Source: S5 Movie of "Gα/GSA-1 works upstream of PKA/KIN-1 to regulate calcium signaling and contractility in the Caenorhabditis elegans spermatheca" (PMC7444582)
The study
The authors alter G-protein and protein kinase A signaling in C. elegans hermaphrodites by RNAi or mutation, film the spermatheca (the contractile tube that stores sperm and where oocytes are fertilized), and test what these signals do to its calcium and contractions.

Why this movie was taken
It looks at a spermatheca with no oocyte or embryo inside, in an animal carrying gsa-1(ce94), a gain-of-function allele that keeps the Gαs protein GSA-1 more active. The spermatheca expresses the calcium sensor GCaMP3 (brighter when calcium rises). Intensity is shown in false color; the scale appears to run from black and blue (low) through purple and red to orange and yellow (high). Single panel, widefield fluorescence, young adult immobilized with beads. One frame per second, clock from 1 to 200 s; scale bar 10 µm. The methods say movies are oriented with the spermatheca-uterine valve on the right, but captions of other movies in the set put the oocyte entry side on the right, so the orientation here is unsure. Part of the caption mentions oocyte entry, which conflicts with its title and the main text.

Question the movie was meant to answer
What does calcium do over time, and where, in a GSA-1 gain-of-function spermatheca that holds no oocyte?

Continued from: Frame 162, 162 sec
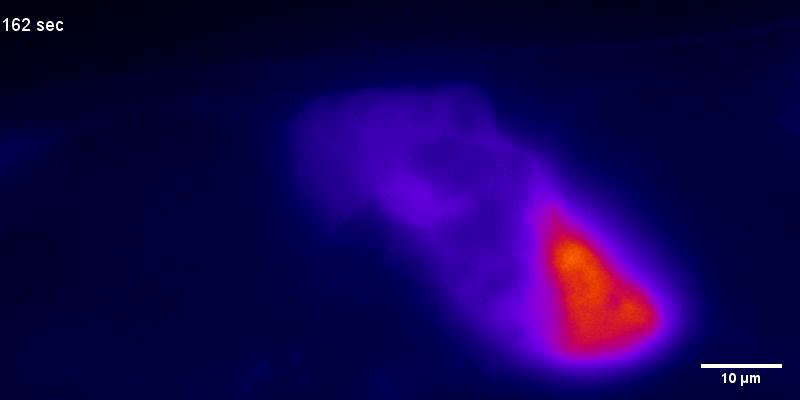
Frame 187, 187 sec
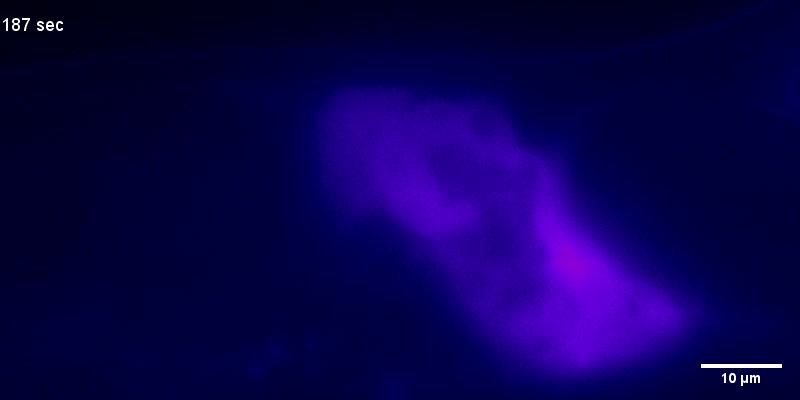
The narrow end shuts off its calcium and the whole spermatheca enters its quiet phase. Wedge and tip GCaMP3 falls steeply from 162 to 166 s and nears baseline by 170 s, probably because release has closed and SERCA is refilling the ER. The wedge's small remaining excess then stays steady, again suggesting thicker tissue or more sensor.

No sixth transient has begun by 187 s, and the crescent and shoulder arm that usually lead stay dim. About 42 s have passed since the fifth onset, slightly longer than the earlier start-to-start intervals, so I would loosen my 30–40 s cycle. Store refilling may set only a minimum pause, with a variable wait for the next start.

The outermost cap draws back by 2–3 µm by 166 s, as tip calcium falls. This may be recoil of a passively moved cap. The tip moves outward by about 3 µm and tapers, mainly after 175 s; about 1 µm of this is lengthening relative to the bag and the rest is shift of the sac. It comes well after calcium has fallen, so its link to myosin relaxation is uncertain.

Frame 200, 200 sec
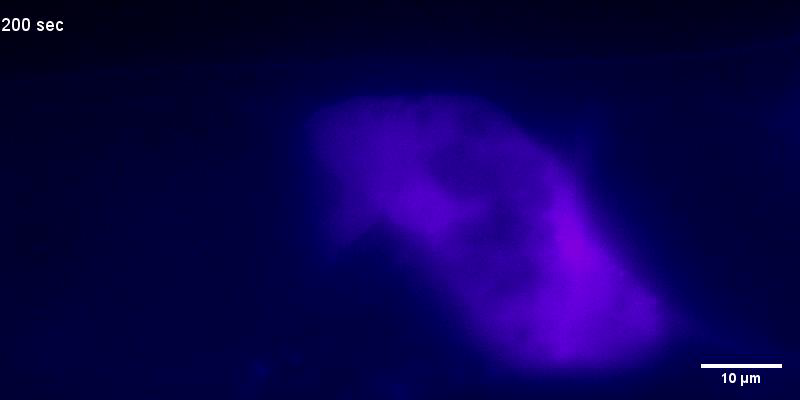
The spermatheca ends the movie in a long calcium pause, yet it still changes shape. GCaMP3 stays low in the crescent, tip and cap, and no sixth transient starts by 200 s. The pause is now about 55 s from the fifth onset, longer than any earlier start-to-start interval seen. The starter cells therefore fire repeatedly without a visible oocyte but not as a strict clock; overactive GSA-1 may raise their excitability, though only a control can show that.

The tip draws in by about 3 µm and blunts, mostly by 193 s and with more than 1 µm of it in the first two seconds, while the concave flank straightens and the outermost cap extends into a corner by 196 s. Most of this is real shortening, because the bag-to-tip distance falls by about 2.5 µm, more than during any of the last three tip transients. The faint body outline shifts too, so neighbouring tissue or worm movement probably reshapes the sac, although slow calcium-independent Rho tension is possible. Tip blunting here clearly does not require high calcium.

The wedge dims slightly as the flank unfolds, consistent with thinner tissue, though focus may have shifted.

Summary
The spermatheca is a contractile myoepithelial tube. In wild type, oocyte entry triggers IP3-dependent calcium release, which with Rho activates myosin. Here, with overactive GSA-1 and no visible oocyte, the empty sac produced five calcium transients in 200 s. The first was already under way at 1 s. The others began near 37–38 s, 72–73 s, 112–113 s and 144–145 s.

In all four visible onsets, broad-end bag cells led. Calcium then spread across the bag, which peaked at about 47, 81, 120 and 153 s and collapsed within several seconds. A sharply bounded triangle at the narrow end peaked later (near 56, 85, 128 and 160 s) and recovered last, and the outermost cap stayed comparatively dim. ER release, passage of IP3 or calcium through gap junctions, and SERCA refilling probably explain this cycle. Calcium stayed low from 170 to 200 s. The sac shifted toward its broad end as the transients faded, but the bag-to-tip distance did not shorten while tip calcium rose, and clear shortening at low calcium (187–193 s) shows that reshaping does not need it. The movie therefore does not establish calcium-driven contraction.

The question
The movie answers this clearly for this animal. Without an oocyte, calcium is neither silent nor constantly high: it rises in repeated tissue-scale transients, with visible starts about 32–40 s apart, and returns to a low level between them. Each visible transient starts at the broad end (46 s), spreads through the bag (152 s) and ends at the narrow end (89 s), with quiet phases such as 200 s. In the paper's wild-type, gsa-1(RNAi) and kin-2(RNAi) movies the oocyte enters opposite the valve in an orientation that would make the broad end here distal, so the transients probably run from the oocyte-entry side toward the uterine valve. Cause is only partly answered. The wild-type movie shows an empty spermatheca with no transient for roughly 40 s before entry, and a review reports that activating PKA, by GSA-1 gain of function or loss of KIN-2, makes calcium pulses cross the spermatheca even without oocyte entry [PMC9692727]. That fits GSA-1 driving these transients, but one animal cannot prove it. The pause of about 55 s after the fifth onset shows the rhythm is irregular.

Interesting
1. The starting point moves within one broad-end crescent. The arm facing the mid-bag leads the second transient (37–38 s), and a patch about 5 µm wide in the shoulder arm leads the fifth (146 s) and narrowly the fourth. Several excitable cells may compete to start. I am confident of the broad-end origin and moderately of the shifting leader. Test: confocal GCaMP with a membrane marker, then ablation of the leader.

2. Tip recruitment varies: its peak follows the bag's by about nine seconds in the second transient, eight in the fourth, six to seven in the fifth, and only three to four in the third. Before the third, tip calcium had not fully recovered, so leftover calcium may have primed it. I am confident of the variation, not its cause. Test: reduce innexins and measure lags; uncage IP3 locally at varied intervals.

3. The wedge peaks with the bag, then its lower part holds or brightens again with the tip, behind a sharp border (89 s). It may relay signals, or bag and narrow-end cells, perhaps the valve, may overlap there. I favour overlap moderately, since widefield light sums both layers. Test: 3D calcium imaging with a valve marker.

